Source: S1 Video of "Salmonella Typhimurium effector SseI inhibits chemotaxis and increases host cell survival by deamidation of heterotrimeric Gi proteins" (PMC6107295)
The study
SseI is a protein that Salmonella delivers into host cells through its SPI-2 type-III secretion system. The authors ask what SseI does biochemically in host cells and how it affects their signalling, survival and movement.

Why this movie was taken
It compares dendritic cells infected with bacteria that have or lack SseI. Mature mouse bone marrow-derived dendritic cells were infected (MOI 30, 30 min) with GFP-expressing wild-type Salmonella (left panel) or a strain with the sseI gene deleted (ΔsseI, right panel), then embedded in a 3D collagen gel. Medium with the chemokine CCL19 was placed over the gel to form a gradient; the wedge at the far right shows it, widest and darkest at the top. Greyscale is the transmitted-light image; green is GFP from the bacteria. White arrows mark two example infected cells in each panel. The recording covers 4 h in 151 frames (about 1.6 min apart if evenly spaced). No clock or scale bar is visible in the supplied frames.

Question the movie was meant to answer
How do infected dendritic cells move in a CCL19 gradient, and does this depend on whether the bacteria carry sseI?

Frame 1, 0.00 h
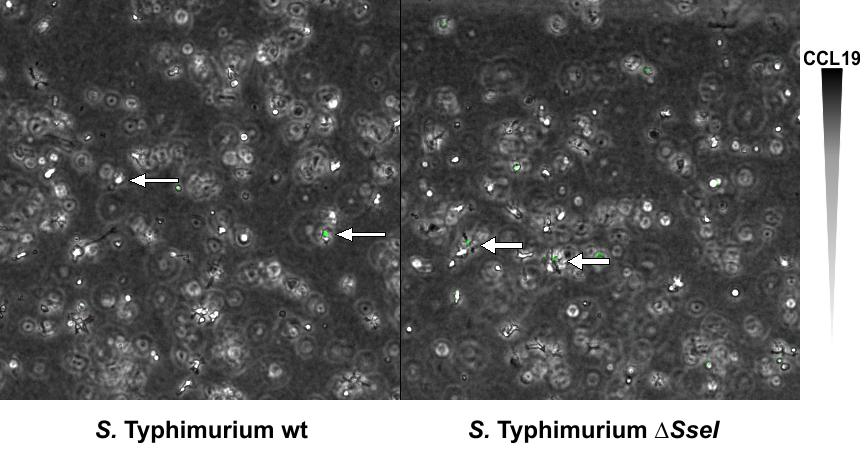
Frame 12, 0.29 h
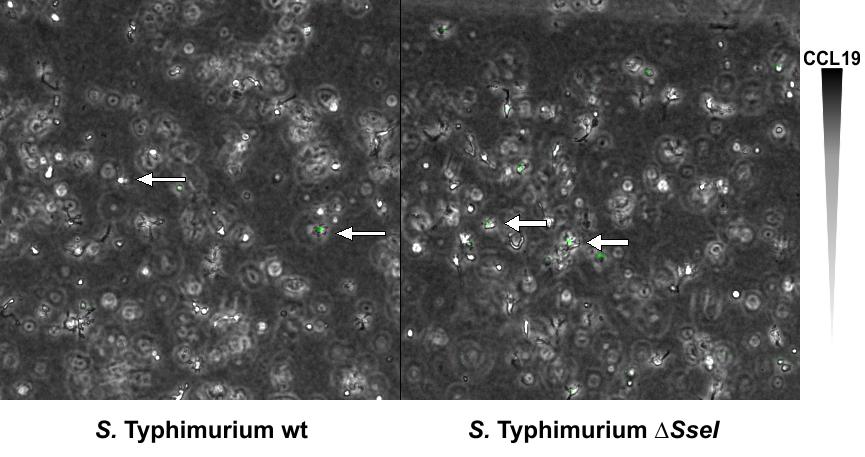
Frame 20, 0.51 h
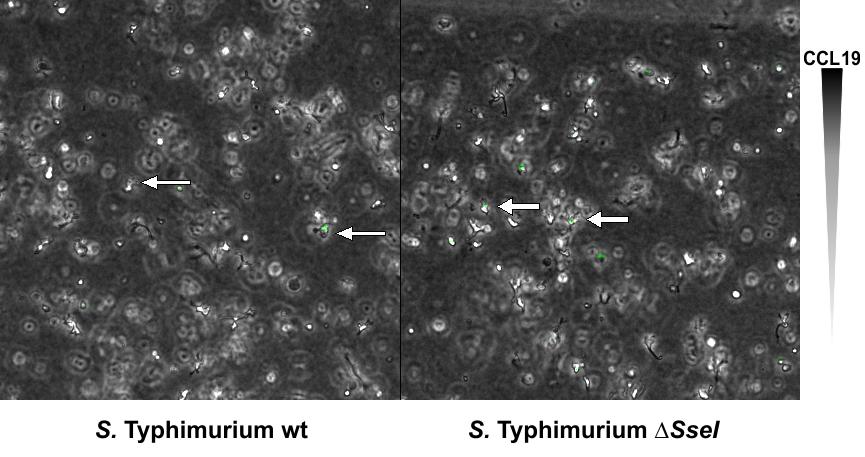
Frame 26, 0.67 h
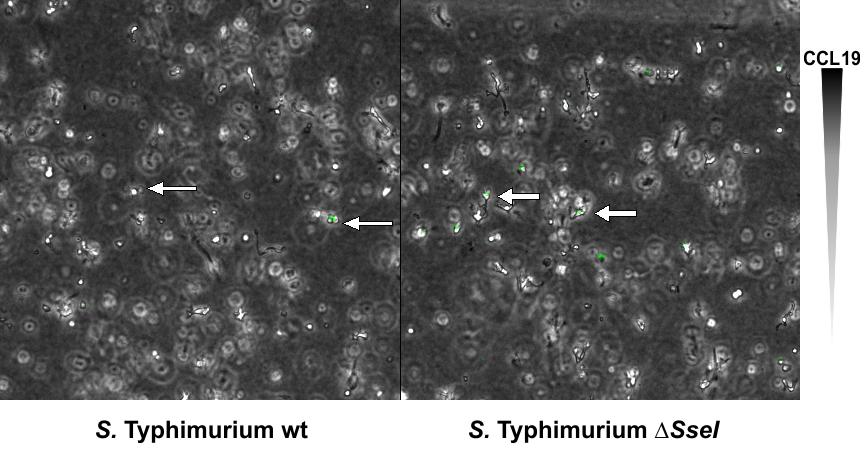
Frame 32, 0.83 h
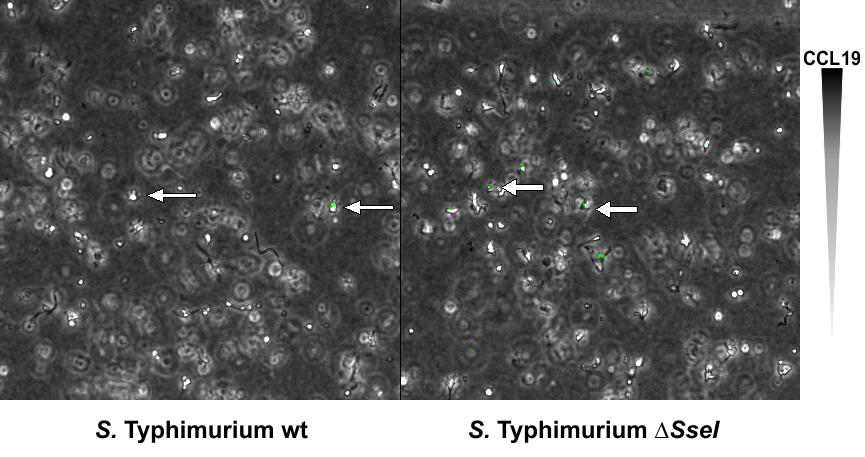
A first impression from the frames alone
The two fields may lie at different distances from the CCL19 source. Seen: a lighter, structured horizontal band runs along the source-side edge of the ΔsseI panel throughout, and the wild-type panel shows none. Inference: the band could be the gel-medium interface or chamber edge, which would put the ΔsseI field next to the source and the wild-type field at an unknown distance. Diffusion would then give the ΔsseI cells an earlier, steeper gradient. That would fit unmarked cells climbing from the start in the ΔsseI gel but starting slowly in the wild-type gel. It would also account for the contrast by 0.29 h, which is early for a SPI-2 effector. It does not easily explain the wild-type right carrier failing later while its unmarked neighbours climb.

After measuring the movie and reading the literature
Chemokine probably reached the two gels differently
In the movie comparing cells infected with normal or mutant Salmonella, even unmarked cells in the normal-strain gel moved almost at random for the first half hour and then turned towards the attractant, those nearest the source first, while cells in the mutant gel did so from the start, so the attractant was probably not matched between the two panels.

The needed tests cannot be run: no chemokine tracer, stage position, clock, scale or second gel per strain is available. What follows shows a mismatch in cell behaviour and infers its cause.

The first reader saw a lighter band at the source side of the ΔsseI gel. It is real: a fixed, tilted strip 15-25 px deep, brighter than the gel below in 11 of 11 time bins, absent from the wt panel and the four panels of S2 and S3. Cells collect in its outermost rows and slow modestly there (2.47 against 2.88 px/frame, p=0.03). A gel or chamber edge is likely, but static objects lie inside it, so it is not simply medium.

The cells say more. Nearly all tracked cells show no GFP. In the first 30 min, 103 of 116 moving tracks in the ΔsseI gel head towards the source, against 48 of 85 in the wt gel, close to chance. At 30-60 min the wt response is ordered by depth: 36 of 40 head up at the top, 34 of 55 in the middle, 19 of 35 at the bottom (p<0.0003). ΔsseI has no such order. Excluding GFP-overlapping tracks, or correlating images without tracking, agrees. In the last hour the gap is no longer significant (0.66 against 0.58, p=0.16).

A response spreading from the source suggests arriving chemokine. An SseI effect should grow instead: deamidation in dendritic cells rises from 2 to 6 h (Fig 5D), and uninfected macrophages beside infected ones show none (S3B).

Several results count against a simple front. Mobility in the wt gel rises at all depths together, so cells also started up late. The depth order is significant in one of three windows. A gap persists to 180 min. Cells near the band are no better directed than deeper ones. Only 1 of 4 other panels shows a similar early slope. I therefore put unmatched early exposure at about 70%, and unequal distance as its main cause at about 45%; a different delay after adding medium would look the same.

An SseI effect remains possible. The two marked wt carriers hardly climb after 1.2 h, but 24% of 164 mobile neighbours are as slow. Figure 5 pools three experiments.

The paper gives neither field position nor start delay. The hazard is known: PMC6909357 warns of delayed arrival in distant cells. What is new is one probable case.

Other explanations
1. Same distance but a different delay between adding CCL19 and imaging, or a leak or gel difference. Explains the motion equally well, not the strip; cannot be separated without records. About 25% as sole cause.
2. Wt-gel cells simply started up later (temperature, polarisation, health). For: mobile fraction 0.53-0.61 at all depths at first, rising together. Against: does not give 36/40 up at top with 19/35 at bottom when mobility is equal (0.77 and 0.73). About 20% as main cause; probably contributes.
3. SseI acting on unmarked cells (dim infection or bystander). For: the wt gel stays less directed until 180 min. Against: deficit is greatest at the start and shrinks, whereas deamidation in DCs is absent at 1 h, faint at 2 h, strong at 4-6 h (Fig 5D), and uninfected macrophages in wt-infected cultures show no rise (S3B Fig; a different cell type). About 8%.
4. Strip is an illumination or stitching artefact. Against: tilted fixed edge in 1 of 6 panels, modest slowing and gathering there. About 15%. Removes the distance cue, leaves the motion evidence.
5. Tracking artefact. Against: sideways velocity near zero; tracker-free measure agrees. Under 5%.
The rivals overlap and do not sum to one.

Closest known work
Nearest: PMC6909357 (passages opened), a 3D collagen DC chemotaxis method using CCL19. It says to image near the gel-medium contact and keep the region constant because distant cells may behave differently owing to delayed chemokine arrival. Same principle. New here: only that unmarked cells show such a probable mismatch in one published two-panel comparison.
PMC3526591 (passages opened): measured fronts in collagen arrive later with distance.
PMC9234131 (passages opened): labelled CCL19 in a 1 mm gel forms in minutes, stabilises in 2-3 h; distance from source decides whether a DC can respond.
PMC9395945 (passages opened): diffusion-based 3D gradients take 30-120 min.
PMC2777311 (passages opened): earlier report that SseI inhibits DC migration; no such control seen in the passages read.

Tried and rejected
Drift and duplicate frames: none. Grey-level trend as a depth cue: only the strip stands out. Front fits in S2/S3: unstable, not used. GFP-positive tracks: 12 wt, 19 ΔsseI, too few. Untracked maxima: invalid because clipping made plateaus counted many times. Chemokine front as the whole story: rejected, because mobility rises at all depths together and a gap persists to 180 min. Absolute distance to the source: cannot be computed.

